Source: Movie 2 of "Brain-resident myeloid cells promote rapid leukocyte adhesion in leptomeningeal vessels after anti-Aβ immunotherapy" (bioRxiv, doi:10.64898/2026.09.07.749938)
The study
The authors use two-photon imaging through chronic cranial windows over the somatosensory cortex of anaesthetised APP/PS1 mice, which develop amyloid plaques, to follow microglia, blood vessels and immune cells before and after anti-amyloid-β antibodies or control IgG.

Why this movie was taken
It is cited with Movies 1 and 3 in the part on microglia near plaques. The mice carry Tmem119-tdTomato, which labels resident microglia; methoxy-X04, injected 24 h before imaging, labels amyloid plaques. No caption is available; from the labelling used, white is probably microglia and cyan the plaque. Left panel: baseline; right panel: 1 week after aducanumab, apparently the same plaque. The dose for this animal is not stated (10 or 30 mg/kg were used). The yellow arrow in each panel is not explained. A clock in minutes starts at 0; its last reading is partly unclear. Scale bar 20 µm.

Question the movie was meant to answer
How do microglia around a plaque look and behave over minutes, and does this differ between baseline and 1 week after aducanumab?

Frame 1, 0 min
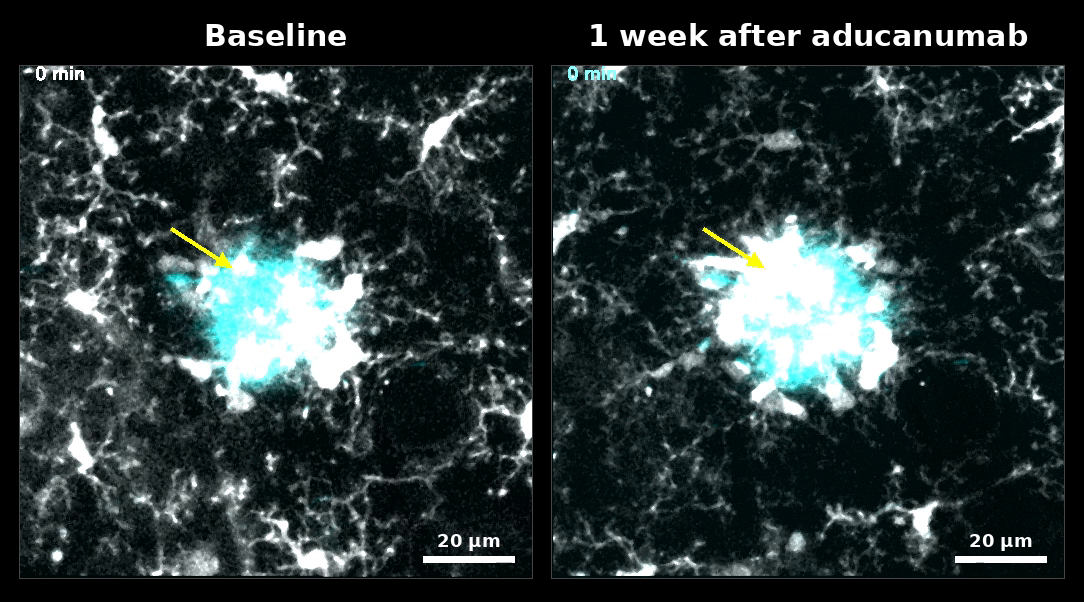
Microglia, marked by Tmem119-tdTomato, share the cortex here with an amyloid plaque whose fibrillar amyloid-β is stained by methoxy-X04. Away from plaques, resident microglia normally keep their cell bodies in place while fine processes extend and retract over minutes, sampling the tissue. At plaques, other work shows that they gather, thicken and press processes against the fibrils through receptors such as TREM2, forming a partial barrier and taking up some amyloid. Aducanumab binds aggregated amyloid-β, and its Fc region can engage microglial Fc receptors. The movie probes whether this changes how the cells contact the plaque and move.

At baseline, microglia cover the plaque unevenly: blunt, thick cell bodies and processes crowd the side away from the arrow, while the quadrant at the arrow carries only a few small patches and its amyloid is largely exposed. Farther out, cells remain ramified, with small somata and branching arbors. One week after antibody, the gain is concentrated where amyloid had been exposed: dense microglial signal fills about nine-tenths of the arrow quadrant, against about a fifth before, while the side that was already crowded gains none. Stubby projections ring the edge, and amyloid remains visible between them. This fits microglia engaging uncovered amyloid, possibly through Fc receptors, by recruitment or by enlargement of cells already there. Tissue away from the plaque is dimmer in this session, so a generally brighter image does not explain it, though a slightly different depth could contribute. Saturated signal hides individual cell borders. Motility cannot yet be judged.

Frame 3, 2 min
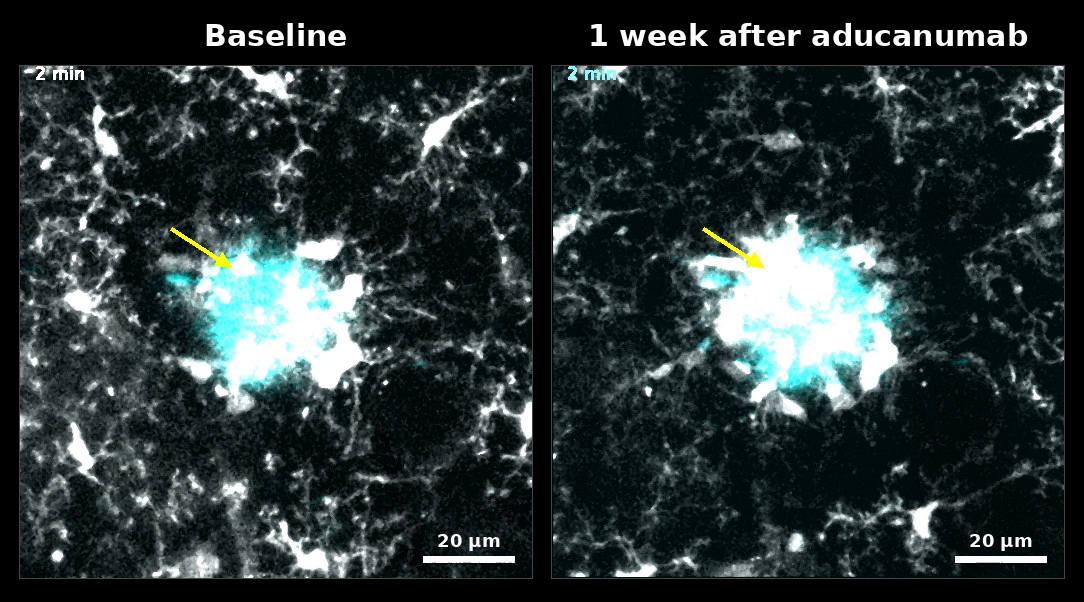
Away from the plaque, ramified microglia survey the tissue by remodelling their finest branches while their cell bodies stay put. At baseline, the small arbor between the plaque and the upper edge of the field changes stepwise: its descending process goes from a simple tip to an open cup at 1 min and a ring by 2 min, while side branches spread from its hub. The cell beside the plaque, on the arrow side, shows a short forked process at 1 min that is less distinct at 2 min. Changes this fast fit actin-driven extension and retraction; the ring could be a cup-like tip sampling material, though no uptake is shown and a small focus shift could mimic some of this.

After antibody, distant cells are just as clearly active. In the upper corner away from the arrow, a stout microglial process carries a thin side twig near its tip, and that twig shortens and thickens within the first 1–2 min while the tip stays in place. The cell may be moving material into the side branch.

The thick plaque-associated cells barely move in either session, and the amyloid keeps its outline. They are probably anchored to fibrils, though saturation would hide movement within the mass. Two minutes cannot establish a difference in motility.

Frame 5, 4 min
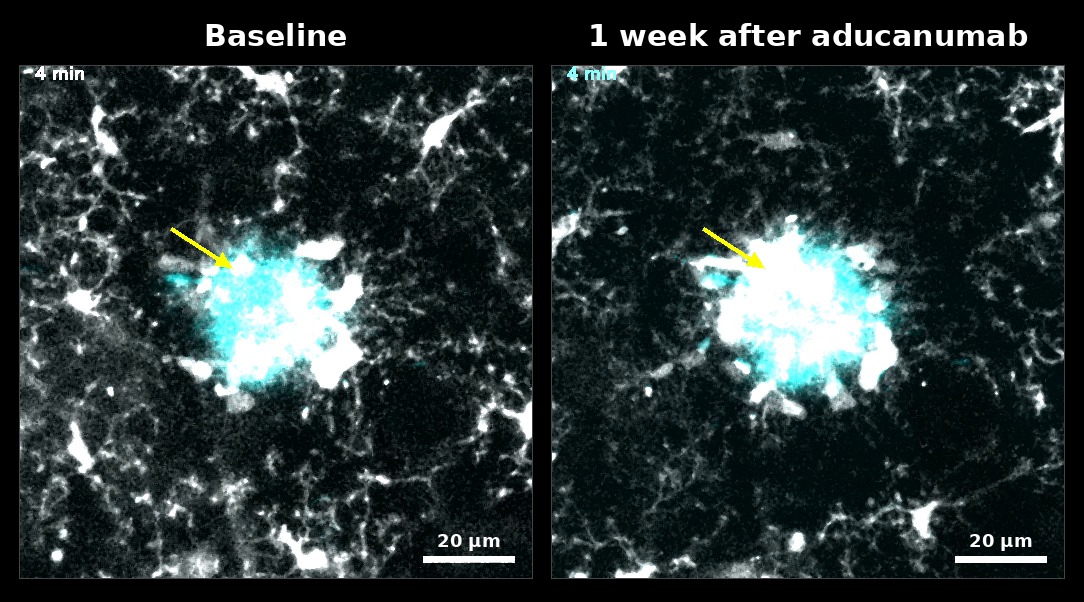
At baseline, ramified microglia switch from extending to withdrawing fine branches, while their cell bodies stay put. In the small arbor above the plaque, the ring-like tip fills in by 3 min and is a compact bulb at 4 min. Over the same time the short side arm higher on its stalk is withdrawn completely, and the branches around its hub begin to thin. The arrow-side cell pulls back the branch pointing toward the plaque by about 4 µm, nearly all of it between 3 and 4 min, while a new twig of about 5 µm appears below that branch. One cell thus retracts and extends at once, which suggests local actin turnover during surveillance rather than directed growth toward amyloid. The bulb could be a collapsed sampling cup or a retracting tip, and nothing shows that it took up material.

After aducanumab, the corner cell withdraws the free tip of its stout process by about 3 µm, so by 4 min the process bends into its thickened side branch. A cell farther from the plaque is therefore switching branches in this session too.

Thin processes beside the baseline plaque become slightly fainter, partly perhaps through focus. The thick plaque-associated microglia and the amyloid keep their arrangement, and the broader coverage after aducanumab persists. That coverage therefore looks like a stable state built up between sessions rather than contact remade from minute to minute.

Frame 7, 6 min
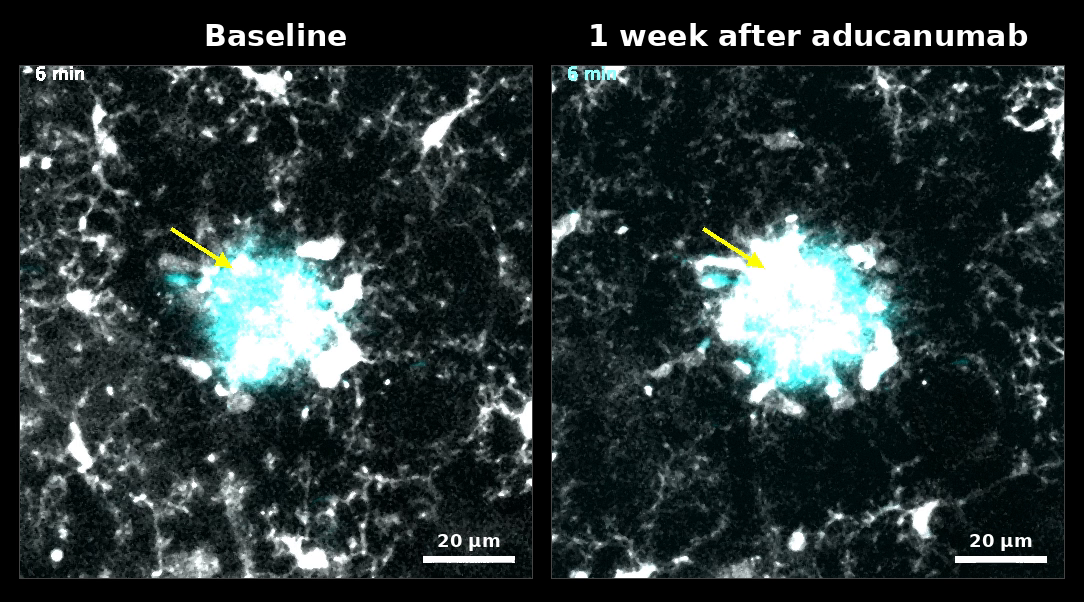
Ramified microglia keep remodelling in both sessions, with cell bodies fixed. At baseline, the arrow-side cell continues to withdraw the branch that points toward the amyloid, shortening it from about 14 to about 10 µm between 4 and 6 min. That is roughly 2 µm per minute, similar to the 1.6–2.6 µm per minute reported for microglial processes moving toward injury in mouse cortex (PMC6513965). The soma, the bulbous lower tip and a bright fixed speck beside the branch stay where they are, so this is a real retraction rather than tissue drift. Above the plaque, the bulb stays in place while its hub and stalk become faint and patchy. A stationary tip argues against simple tip retraction; the stalk may be thinning or leaving focus.

After aducanumab, the corner cell continues the branch switch it had begun: with the free tip already gone, the side branch brightens and thickens, so that by 6 min the process and its branch form one bent limb around a dark gap. Distant cells therefore still remodel quickly, probably through actin turnover, so antibody has not abolished surveillance; one cell cannot compare rates. Plaque-associated cells keep their positions and coverage in both sessions, consistent with stable attachment to amyloid.

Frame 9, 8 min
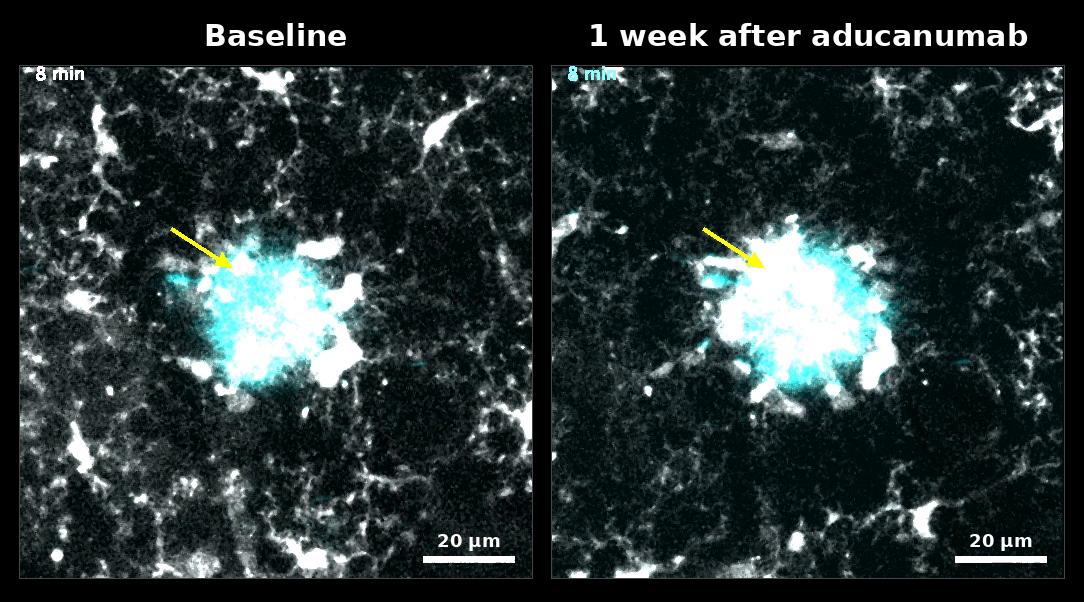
At baseline, a surveying microglial process above the plaque replaces its rounded tip with finer extensions. The bulb shrinks at 7 min and is gone by 8 min, leaving a slender, slightly forked end, while the stalk becomes a continuous thread reaching up to the cell body at the edge of the field, as it also nearly did at 3–5 min. The small arbor is therefore probably a branch of that cell, and the stalk's fading at 6 min was at least partly due to focus. The hub's side branches, by contrast, keep thinning out. The bulb may have reopened through renewed actin growth, but a focus shift could contribute, and uptake remains unsupported. On the arrow side, the branch withdraws by about another 2 µm by 7 min; by 8 min its end has swung to a new angle and reached out again by roughly as much, so retraction gives way to probing.

After aducanumab, the corner cell completes its branch switch: the side branch is thickest at 7 min, and by 8 min it and the parent process form a single bent limb. The tip that withdrew earlier does not return, so this is a redirection rather than a reversal. In both sessions, plaque-associated microglia keep their positions and coverage while distant processes turn over, which strengthens the contrast between anchored and surveying cells without showing a difference in rate.

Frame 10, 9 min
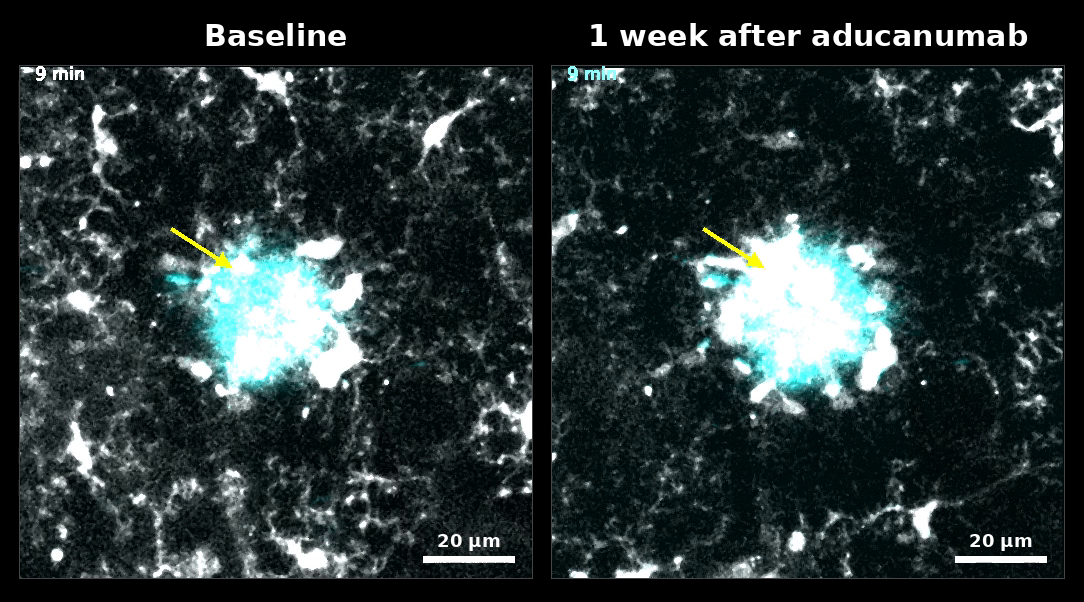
Baseline microglia still make small adjustments on processes that are already in place. The arrow-side cell keeps its soma and bulbous lower tip, but the branch to that tip now arches and carries a small sprig pointing toward the plaque, while the branch above it that had just reached out is shorter or fainter at its end. Above the plaque, the process holds its tip where it was, its stalk remains a thin thread to the cell body, and the twig beside the tip is slightly brighter, as the hub continues to lose its side branches. Local actin-driven budding would explain a new twig on a stable shaft. Growth in one branch alongside loss in another fits ongoing surveillance, not a shared switch to growth. A small focus shift may contribute to the faintest changes.

After aducanumab, the corner cell's bent branch looks thinner, and the processes below it are looped and distinct, so surveillance continues there too. In both sessions, the thick plaque-associated microglia and the amyloid keep their outlines, and the bodies at the rim have shifted by no more than about 0.1 µm since the start. Over nine minutes, the main visible difference between sessions remains coverage of the plaque; a difference in motility has not been shown.

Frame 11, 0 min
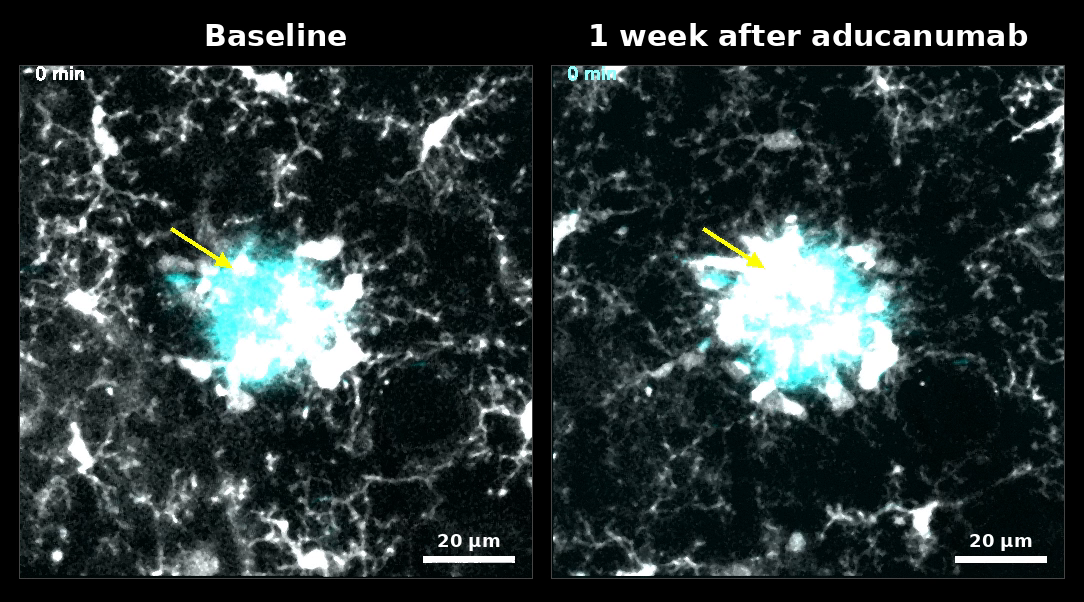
The microglia return at once to their opening arrangement, and the clock to 0 min: the movie has looped, and this frame repeats its start. The long arrow-side branch and sharp fine arbors are therefore the earlier state of these cells, not new growth.

Set beside the 9 min frame, the opening shows the net result of nine minutes of surveillance. At baseline, the arrow-side branch began about 20 µm long and ended at roughly half that or less, while the cell's soma and bulbous lower tip stayed put. Above the plaque, the process kept its tip site but lost its side arm and most of the branches around its hub. Fine processes close to the plaque also thinned out in both sessions, partly perhaps through focus.

Plaque-associated microglia are in the same places at both times. After aducanumab they cover more amyloid at the start and at the end, with stout projections radiating from the rim. The difference in coverage holds; a difference in motility remains unproven.

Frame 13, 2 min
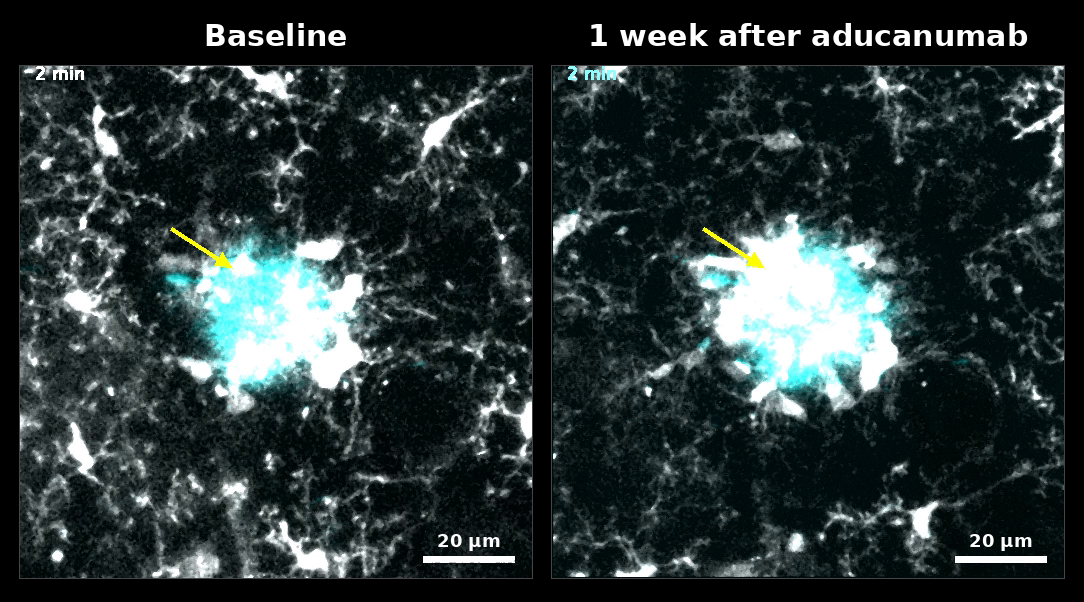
The small arbor above the baseline plaque repeats its opening sequence: a simple tip at 0 min curls by 1 min and is ring-like by 2 min, while side branches spread from its hub. This is the same surveillance seen again, not a second round of it.

The replay shows how the arrow-side withdrawal starts: the branch toward the plaque loses only its faint outermost 2 µm by 2 min, while the swelling near its end stays in place. Long, thin processes fanning from the crowded side of the plaque shift and realign from minute to minute without becoming denser overall, so cells attached to amyloid may still survey on their outer side. After aducanumab, the corner cell's side twig again shortens and thickens while its stout tip is still present.

Plaque-associated microglia stay put in both sessions. After aducanumab, greater coverage remains the clear difference; the loop adds no independent evidence about motility.

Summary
Two microglial states coexist here. Cells at the plaque hold fixed positions on amyloid, with rim bodies shifting by about 0.1 µm or less in nine minutes, while ramified cells farther away keep their somata in place and remodel fine processes, probably by actin turnover. At baseline, blunt microglia crowd the side of the plaque away from the arrow. Above the plaque, a surveying process curls into a ring-like tip by 2 min, closes into a bulb by 3–4 min, and ends in fine extensions by 8 min, as its hub loses most side branches. The arrow-side cell withdraws a branch from about 20 to about 8 µm by 7 min, fastest from 3 min on (roughly 2 µm per minute), then probes again; a sprig appears on its lower branch at 9 min. One week after aducanumab, microglia cover more of the plaque from the first frame and stay that way. A cell in the upper corner away from the arrow switches branches: a side twig thickens from 1 min, the original tip is gone by 4 min, and one bent limb remains by 8 min. The movie holds ten time points, 0–9 min, and then loops, so the replay adds no new behaviour.

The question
The movie answers the question partly. It shows how the cells behave: plaque-associated microglia are thick and almost stationary, while distant cells extend and retract processes over minutes in both sessions (baseline 0–9 min; after antibody 0–8 min). Coverage differs: dense microglial signal fills about 37% of the plaque region at baseline and 57–60% after aducanumab, at every time sampled. Most of the gain is in the arrow quadrant (about 18% to 91%), where amyloid had been exposed; the crowded side gains none. The companion movies point the same way: one plaque hardly changes after control IgG (about 7% to 8%), and a second plaque after aducanumab goes from about 13% to 50%. The IgG plaque is more diffuse and had few microglia to begin with, so it is not a close match. Engagement through Fc receptors is a plausible cause, since antibody on plaques is known to trigger Fc receptor-mediated uptake by microglia (PMC5009806), but nothing here reports it. Minute-to-minute similarity of the fine processes is comparable before and after antibody, and the small difference is no larger than that between the IgG sessions, so no difference in motility is shown. Neither uptake nor obvious plaque shrinkage is visible, and saturation and imaging depth limit the comparison.

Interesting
1. Several distant microglial somata occupy different places after a week, although amyloid landmarks match (compare the 0 min panels). Cells may have migrated toward the plaque or been replaced, and more cells seem to keep their places in the IgG movie. I am moderately confident of the difference but not of its cause, since depth may differ. Daily volumetric imaging of sparsely labelled cells, with an IgG group, would test this.

2. Fine processes within about 20 µm of the plaque edge thin out over nine minutes (contrast down by nearly a fifth at baseline and an eighth after antibody), while arbors farther than about 40 µm do not. Microglia anchored to amyloid may thus be motile on their outer side. The same loss occurs in both IgG sessions, so it is not an antibody effect, and there it affects the whole field, so drift or bleaching may contribute. Confidence is low. Fast, drift-corrected stacks of single labelled cells would test this.

3. A small methoxy-X04-positive streak beyond the crowded side appears at a matching position in both sessions without a thick microglial cuff. It lies on the edge of a round, signal-free profile about 20 µm wide, possibly a vessel, so vascular amyloid is a likely explanation. Alternatively, it is a small parenchymal deposit; in APP/PS1 mice only about half of very small plaques have clearly activated microglia (PMC4370641). Confidence is low because vessels are not labelled here. Vessel labelling and antibody staining, repeated across deposit sizes, would test this.

